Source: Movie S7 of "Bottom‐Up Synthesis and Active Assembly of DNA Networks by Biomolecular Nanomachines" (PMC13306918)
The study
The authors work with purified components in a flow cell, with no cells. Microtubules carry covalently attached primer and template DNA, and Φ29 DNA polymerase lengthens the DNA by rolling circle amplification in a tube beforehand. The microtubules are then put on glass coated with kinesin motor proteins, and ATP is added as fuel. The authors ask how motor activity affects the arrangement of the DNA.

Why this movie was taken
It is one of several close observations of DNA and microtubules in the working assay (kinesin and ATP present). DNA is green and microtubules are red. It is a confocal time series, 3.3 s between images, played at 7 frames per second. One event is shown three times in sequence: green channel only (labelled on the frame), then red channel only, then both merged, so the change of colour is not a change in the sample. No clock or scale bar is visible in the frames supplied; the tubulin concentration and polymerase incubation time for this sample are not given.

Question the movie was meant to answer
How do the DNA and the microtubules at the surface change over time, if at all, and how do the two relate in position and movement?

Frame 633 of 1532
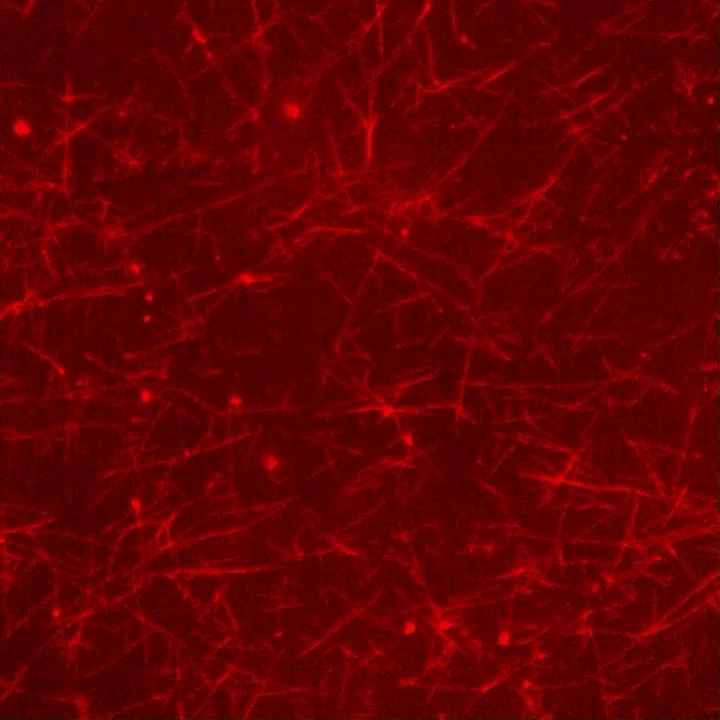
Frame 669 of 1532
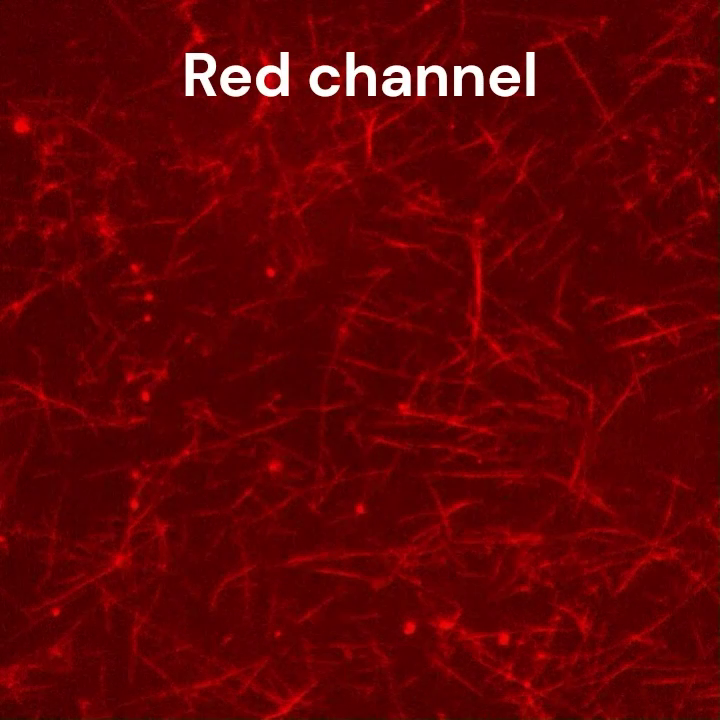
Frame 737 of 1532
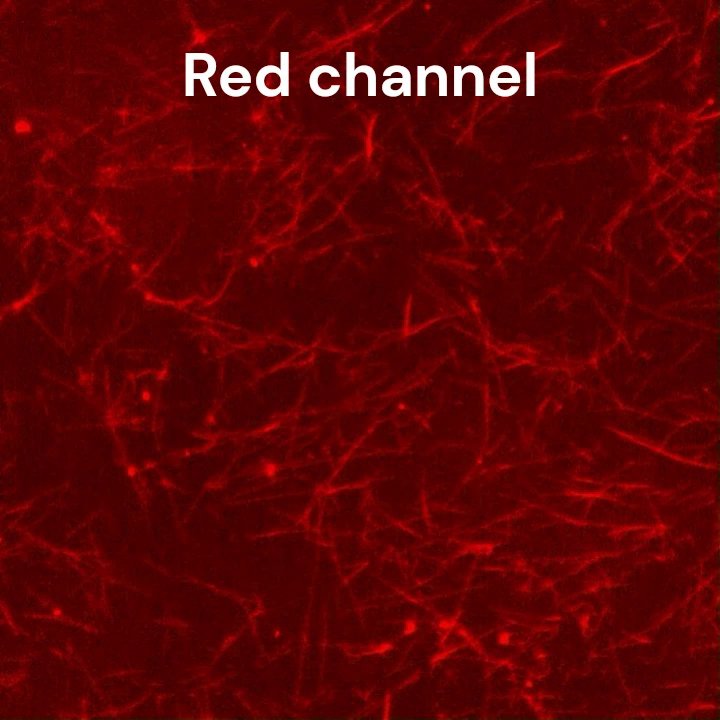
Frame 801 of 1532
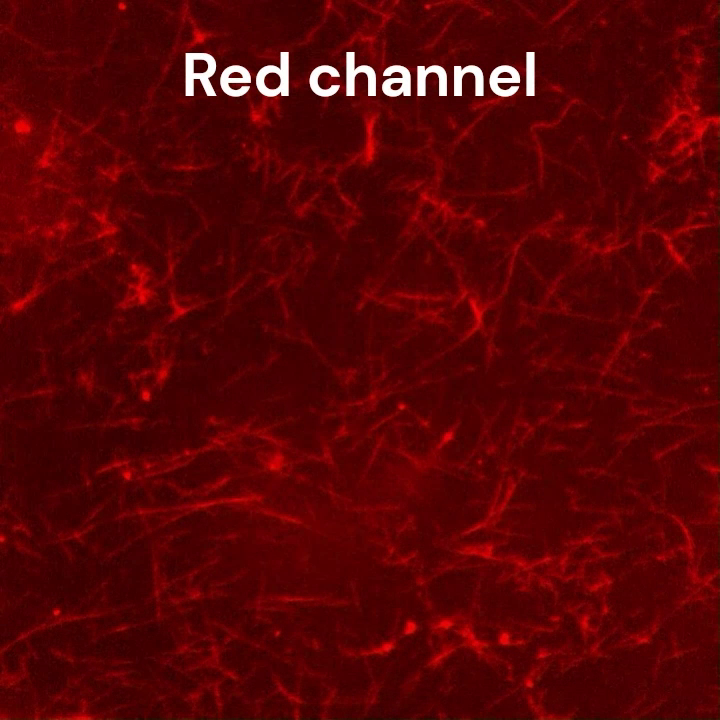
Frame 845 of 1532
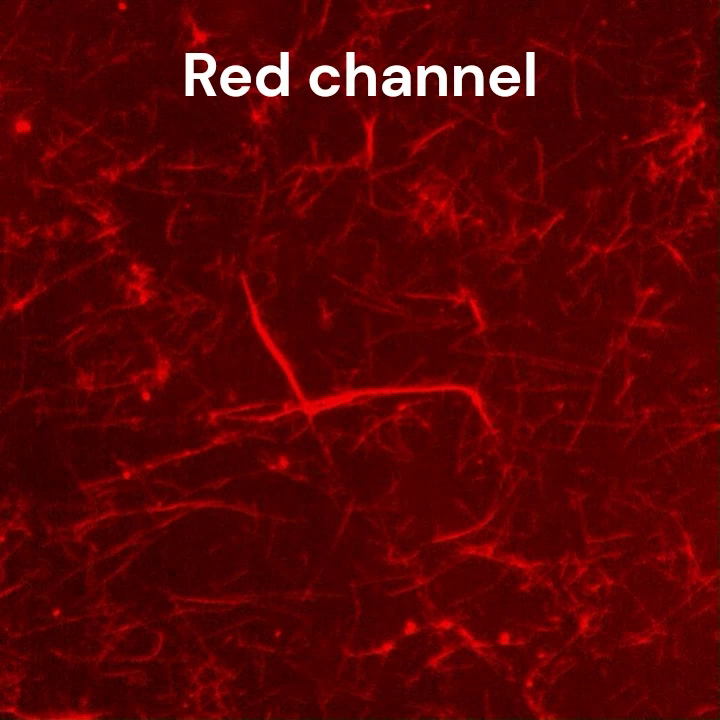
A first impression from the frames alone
Pre-existing DNA lines appear to recruit and align microtubules along their own axis. The DNA channel shows these two collinear segments from the start (185-629). Tubulin shows no matching line at 633-645, only filaments crossing at other angles. A short streak lies on the left segment by 722. By 837-845 both segments carry tubulin streaks along the same line, and these remain to 1081. The merged ending (1489-1529) again shows tubulin and DNA running together there. The notes treat DNA mainly as a point snag, or as something microtubules draw out. Here the order is reversed: the DNA line comes first and aligned filaments accumulate later. Bleed-through is unlikely, because bright DNA was present at 633 without a tubulin line and the largest DNA clump does not appear as a matching tubulin mass. Inference: DNA carried on gliding filaments may stick to the surface line, or the line may deflect filaments until they run parallel to it, giving feedback in which old DNA tracks organise new filaments.

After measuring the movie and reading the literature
Stalled microtubules settle along existing stretched DNA lines
In one movie, microtubules came to rest lying along some DNA lines that were already on the glass (10 of 44 lines clearly gained them), but this happened while microtubules were jamming everywhere, and filaments still gliding showed no sign of being turned by the DNA.

Three tests the claim needs cannot be run here: gliding of DNA-free filaments, DNA lines laid down beforehand, and imaging of single tethers. The cause therefore stays open.

The observation itself is real. In Movie S7 two pieces of the upper DNA network are present from the first images, while tubulin there is weak or runs at other angles. Tubulin then increases along both: by mid-movie the gain is about 20 grey levels on the left and 24 on the right. Lines rotated about the same centres gain at most 4 and 8, and random lines rarely gain as much. DNA signal fades and a reference spot stays steady, so bleed-through and rescaling do not explain the rise. The left streak covers about 5 µm, half the line, and forms at about 688-715 after a shorter precursor.

It is a tendency, not a rule. Across the field, gained tubulin follows early DNA lines better than all 32 shifted masks (0.39 against 0.25 within 15°), but only 10 of 44 pieces gain significantly and 25 of 44 were already aligned at the start. Static tubulin rises by a similar factor away from DNA.

Microtubules meanwhile stop moving everywhere: image-to-image correlation climbs from 0.46 to 0.94, and the aligned gain is over by mid-movie. Tubulin still moving in S7 has the same angles on DNA as elsewhere (0.25-0.27 against 0.25-0.26), although twelve added test filaments would have raised this to over 0.4. In S5 and S6, where gliding continues, moving filaments show at most a small on-line excess and tubulin on the network does not build up, so the rise repeats in 0 of 2 testable movies. Strong steering of gliding filaments is unlikely; rare steering is not excluded.

I favour capture with arrest: filaments prepared to carry DNA may stick to a line through that DNA, be pulled straight, and stall. The paper describes such stalling for tethered filaments. What is added is that tubulin can arrive later along older lines, which qualifies its statement that microtubules are largely unaffected by DNA. Figure 4A already pictures matching meshes at higher density, without analysis. In the nearest independent work, moving microtubules align with a passive actin nematic (PMC9894751); here only stopped ones match. Feedback, in which old DNA tracks organise new filaments, is untested, and one jammed field cannot separate selective retention from chance stalling.

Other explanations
1. The line deflects gliding filaments until they run parallel, about 6%. Against: in S7 moving tubulin within 15° of the DNA is 0.25-0.27 on the line, 0.26-0.28 at 6 px and 0.24-0.25 at 10 px, vs 0.25-0.26 shifted; adding 12 synthetic collinear filaments raises it to 0.41-0.46, so strong guiding would be seen; rare guiding would not. S5/S6: 0.25-0.31 on the line, 0.24-0.27 at 10 px; positive control 0.35-0.37. For: in S5/S6 some on-line values slightly exceed the shifts (up to 0.31 vs 0.25), possibly residue from moving DNA; one S7 window in a check gave 0.32 vs 0.26, others 0.16-0.18.

2. Chance plus jamming: filaments stop anywhere, and those on DNA were noticed, about 12%. For: similar fold off DNA, 34/44 pieces without clear gain. Against: aligned gain beats 32/32 shifted masks.

3. Attached filaments were there from the start and are revealed as the carpet clears, or captured filaments bring DNA with them, about 15%. For: 25/44 pieces aligned early; early left-half excess 8.1; right-line beads shift at about i 50-60. Against: absolute excess, not only contrast, rises several-fold.

4. Bleed-through or scaling makes the rise, about 2%. Against: fading green, steady spot. Not excluded for the constant overlap in S5/S6 (slopes 0.2-0.6).

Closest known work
PMC13306918 (source, opened): same system; tethered filaments stall in line with stretched DNA. Left as new: tubulin arriving later along DNA lines already on the glass, with counts.

PMC9894751 (nearest independent paper, opened at passages): microtubules gliding on kinesin align with and are funnelled by a passive actin nematic. Same: a passive polymer orients kinesin-driven microtubules. Differs: there MOVING filaments align by steric forces on a fluid bilayer; here only stopped ones match the line.

PMC5792447 and PMC6079095 (not opened, search openings only): DNA controls swarms of gliding microtubules. Differs: no pre-laid DNA line in the openings read.

The source's refs 40-43 on DNA stretching were not found in the searches.

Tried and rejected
A check used a text mask in the wrong place, so label letters were scored as DNA; replaced by checks. A check returned nothing; rerun as a check. A check failed by memory on S5; redone in a check. Late-minus-early comparison in S5/S6 was confounded because early masks no longer match the later image, as expected if the network or stage shifts; replaced by time-local masks. Alignment of moving filaments was sought in S7, S5 and S6 with positive controls and not found beyond small on-line excesses in S5/S6.

